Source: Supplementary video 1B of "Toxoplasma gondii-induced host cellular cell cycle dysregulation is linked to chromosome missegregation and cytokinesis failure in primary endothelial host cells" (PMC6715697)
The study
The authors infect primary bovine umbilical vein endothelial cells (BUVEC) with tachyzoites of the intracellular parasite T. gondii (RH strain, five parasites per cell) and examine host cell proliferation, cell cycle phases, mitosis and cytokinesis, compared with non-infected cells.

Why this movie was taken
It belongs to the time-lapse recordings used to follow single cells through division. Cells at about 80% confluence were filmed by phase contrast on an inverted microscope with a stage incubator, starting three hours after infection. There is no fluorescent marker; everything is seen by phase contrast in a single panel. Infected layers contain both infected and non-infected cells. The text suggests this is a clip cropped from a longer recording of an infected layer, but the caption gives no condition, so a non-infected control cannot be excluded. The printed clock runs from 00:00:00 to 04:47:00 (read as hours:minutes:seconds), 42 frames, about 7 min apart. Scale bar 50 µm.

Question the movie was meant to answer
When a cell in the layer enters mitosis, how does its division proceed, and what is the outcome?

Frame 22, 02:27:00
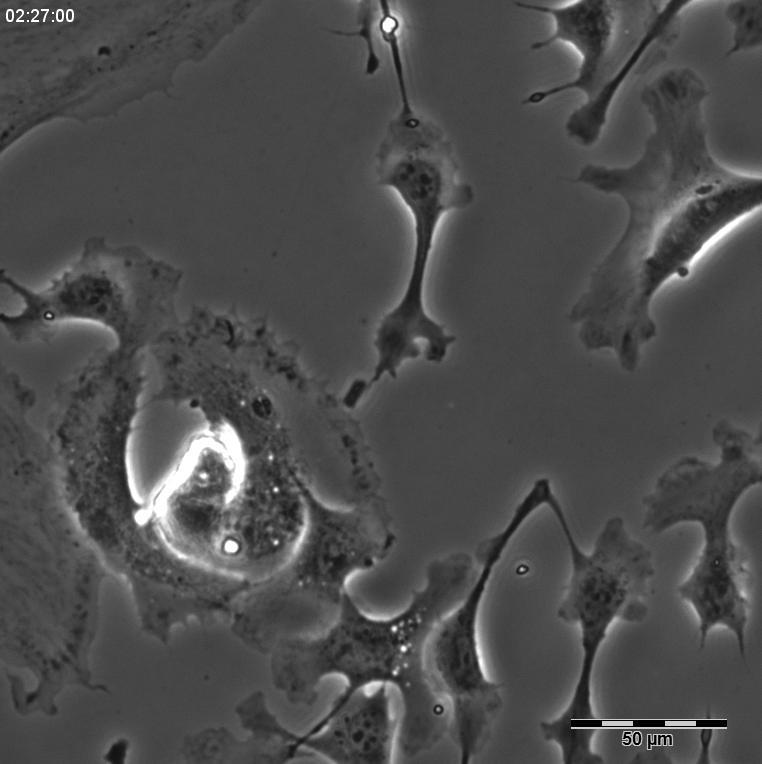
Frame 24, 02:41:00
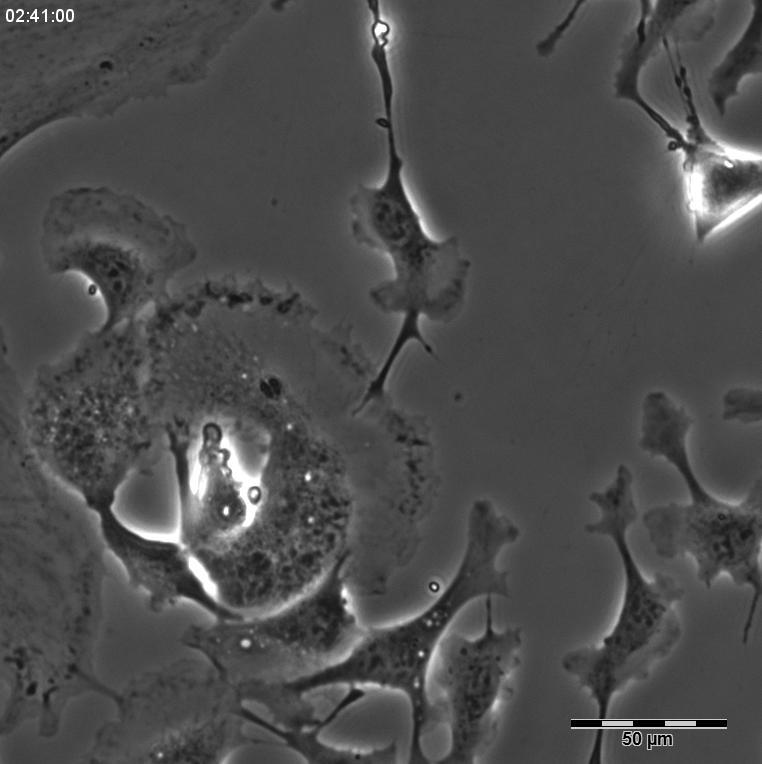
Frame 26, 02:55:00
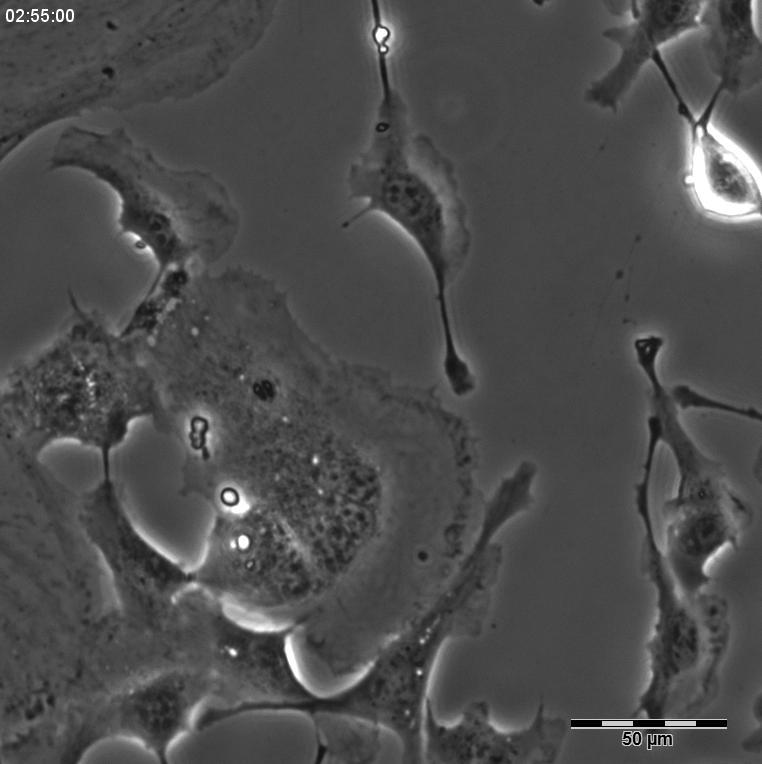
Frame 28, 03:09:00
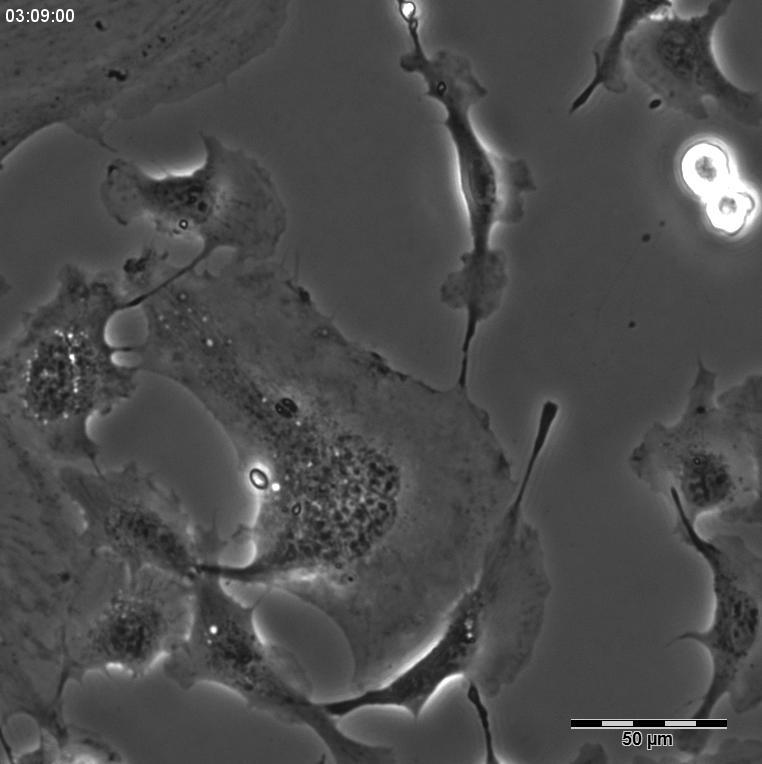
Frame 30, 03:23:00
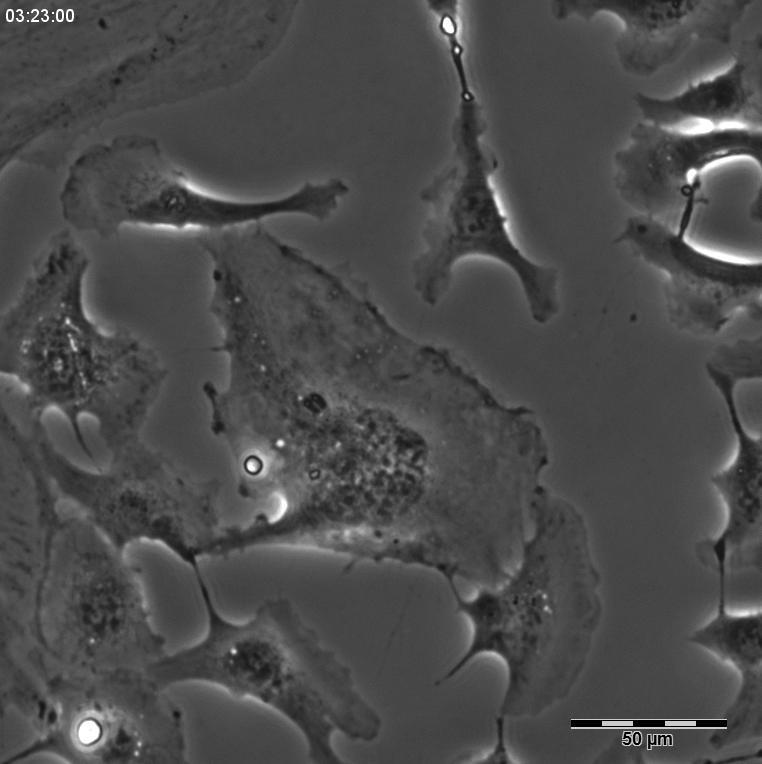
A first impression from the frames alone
Only part of the three-way cleavage holds: two lobes merge while the crescent lobe separates. Seen: the last refractile dome sinks, a pale seam between two granular fields remains at 02:55 and is gone by 03:09, while bare substrate opens toward the crescent. Compartments with dark nucleolus-like bodies appear in the single field from 04:26. Inference: one furrow regressed while another succeeded in the same cell, so furrow stability was set locally, perhaps by midzone quality or traction. The result would be one multinucleate and one smaller product rather than three cells or one.

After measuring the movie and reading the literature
Giant cell splits three ways, partly rejoins
In one filmed division, a giant cell that the authors call infected rounds up and splits into lobes, but only one small cell clearly leaves; the rest appears to spread back into one large cell with several nucleus-like compartments, an outcome already filmed in other multipolar divisions.

Two tests this claim needs cannot be run on this movie: whether membranes are continuous, and whether each lobe holds chromosomes. There is no membrane, dye or DNA label, and my substitute, a bright-line filter, failed its control. What follows is one event, 1 of 1 giant cell seen dividing.

Seen: a very large flat endothelial cell rounds between 01:24 and 01:31. At 02:06 its outline is lobed, and at 02:13 three refractile lobes with dark centres are visible. A multipolar division is the natural reading.

The first reader's account is right in outline. The dome flattens into the larger product, a pale seam shows at 02:55, and afterwards there is one granular field. The filter scores the seam at 48.5 against 31-33 in neighbouring frames. But a boundary I can see scores only 27-34, and granular or nuclear texture reaches 46.9 later, so a brief bright line is real and the absence of a membrane is not demonstrated. Dome and field already look continuous at 02:34, before the seam. By 04:12-04:26 at least three nucleus-like compartments share one outline, which favours one multinucleate cell over stacked cells.

The account of the crescent needs correcting. Between 02:34 and 02:55 it narrows into two parts. The upper becomes a separate small cell. The lower is tied to the large product by a phase-dense cord until about 03:30; a broad sheet then covers the junction, and by 03:58-04:19 the piece lies in the large cell's left arm with no edge I can see. Its ground was empty before, so it probably came from the giant cell. Cord widths fluctuate and do not prove the bridge reopened. Fusion and overlap remain open.

The best explanation, at 0.60, is multipolar cleavage with incomplete cytokinesis. Local control of furrow stability is untested, as is any role of the parasite in this cell. About five round-ups followed in movie 1A looked two-way, but none was a comparable giant cell.

The paper shows this clip as Fig S1B, an infected cell that 'still contains two nuclei after cell division', plots cytokinesis failure in Fig 1E, shows extra centrosomes in Fig 5, and mentions tripolar mitosis. It does not describe the lobes or their fates. The phenomenon is established elsewhere: PMC4891019 filmed RPE-1 cells dividing into three, two of which fused, with later failure of the remaining cytokinesis; PMC3071733 shows four merging to two. What remains new is one example in a primary endothelial cell of an infected layer.

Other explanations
1. Overlap without fusion: lobes, or the lower-left piece, slide under or over the main product and membranes persist. For: phase contrast hides thin overlapping edges, and the line detector has no margin over texture. Against: no visible boundary around the lower-left piece in f33-36, and the compartments move together in f38-42. 0.22.
2. No real third furrow: an unequal two-way division in which the dome is a late-spreading thick part of one multinucleate lobe and the seam a fold or halo. For: the seam exceeds its neighbours in one frame only; dome and field look continuous in f23. Against: three lobes with dark centres in f20. 0.14.
3. The lower-left piece is an unrelated neighbour. Against: that ground is empty in f17-20 and the strip is continuous with the crescent in f22-24. 0.03; it would alter only the correction.
4. Splice, drift or focus artefact. Against: stable intensity and continuous scene. Below 0.01.

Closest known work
PMC4891019 (passages opened), the nearest: chrysotile-treated RPE-1 and LC-HK2. Fig 3E: a multipolar telophase made 3 cells, 2 fused, and the cytokinesis of the remaining 2 later failed. Fig 3F: a multinucleate cell divided into 3 that fused to give 2 daughters. Same: selective reunion of lobes and later regression. Differs: asbestos fibre, human lines. What is left as new: one example in a primary bovine endothelial cell from a T. gondii-infected layer.
PMC3071733 (opened): HK2 with chrysotile; a cell starting four daughters merged to two in telophase; bridge-linked cells approached each other.
PMC13325660 (opened): spontaneous tripolar mitosis with polyploid progeny attributed to cytokinesis failure.
PMC6721694 (opened): heat-stressed cancer cells; multipolar division of polyploid cells; cites bridges retracting to binucleate cells.
PMC11090133 (abstract only): late cytokinetic regression makes binucleate hepatocytes.
PMC6715697 (source, opened): outcome only.

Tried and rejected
Bright-line detector as a membrane test: failed its own control, since a visible boundary scored 26.6-33.6 and texture about 31-33; scores as high as the seam recur at f38 (46.9). It supports only a brief bright line at f26. Cord widths as proof of bridge reopening: single-profile values fluctuate (1.6-5.1 um), so not used as proof. Saturated-area listing of mitoses in movie 1A also picked up debris, halos and the panel divider, so outcomes were read by eye. Reading the neck on the crescent as a second cytokinesis was not adopted; tearing by migration fits equally well.

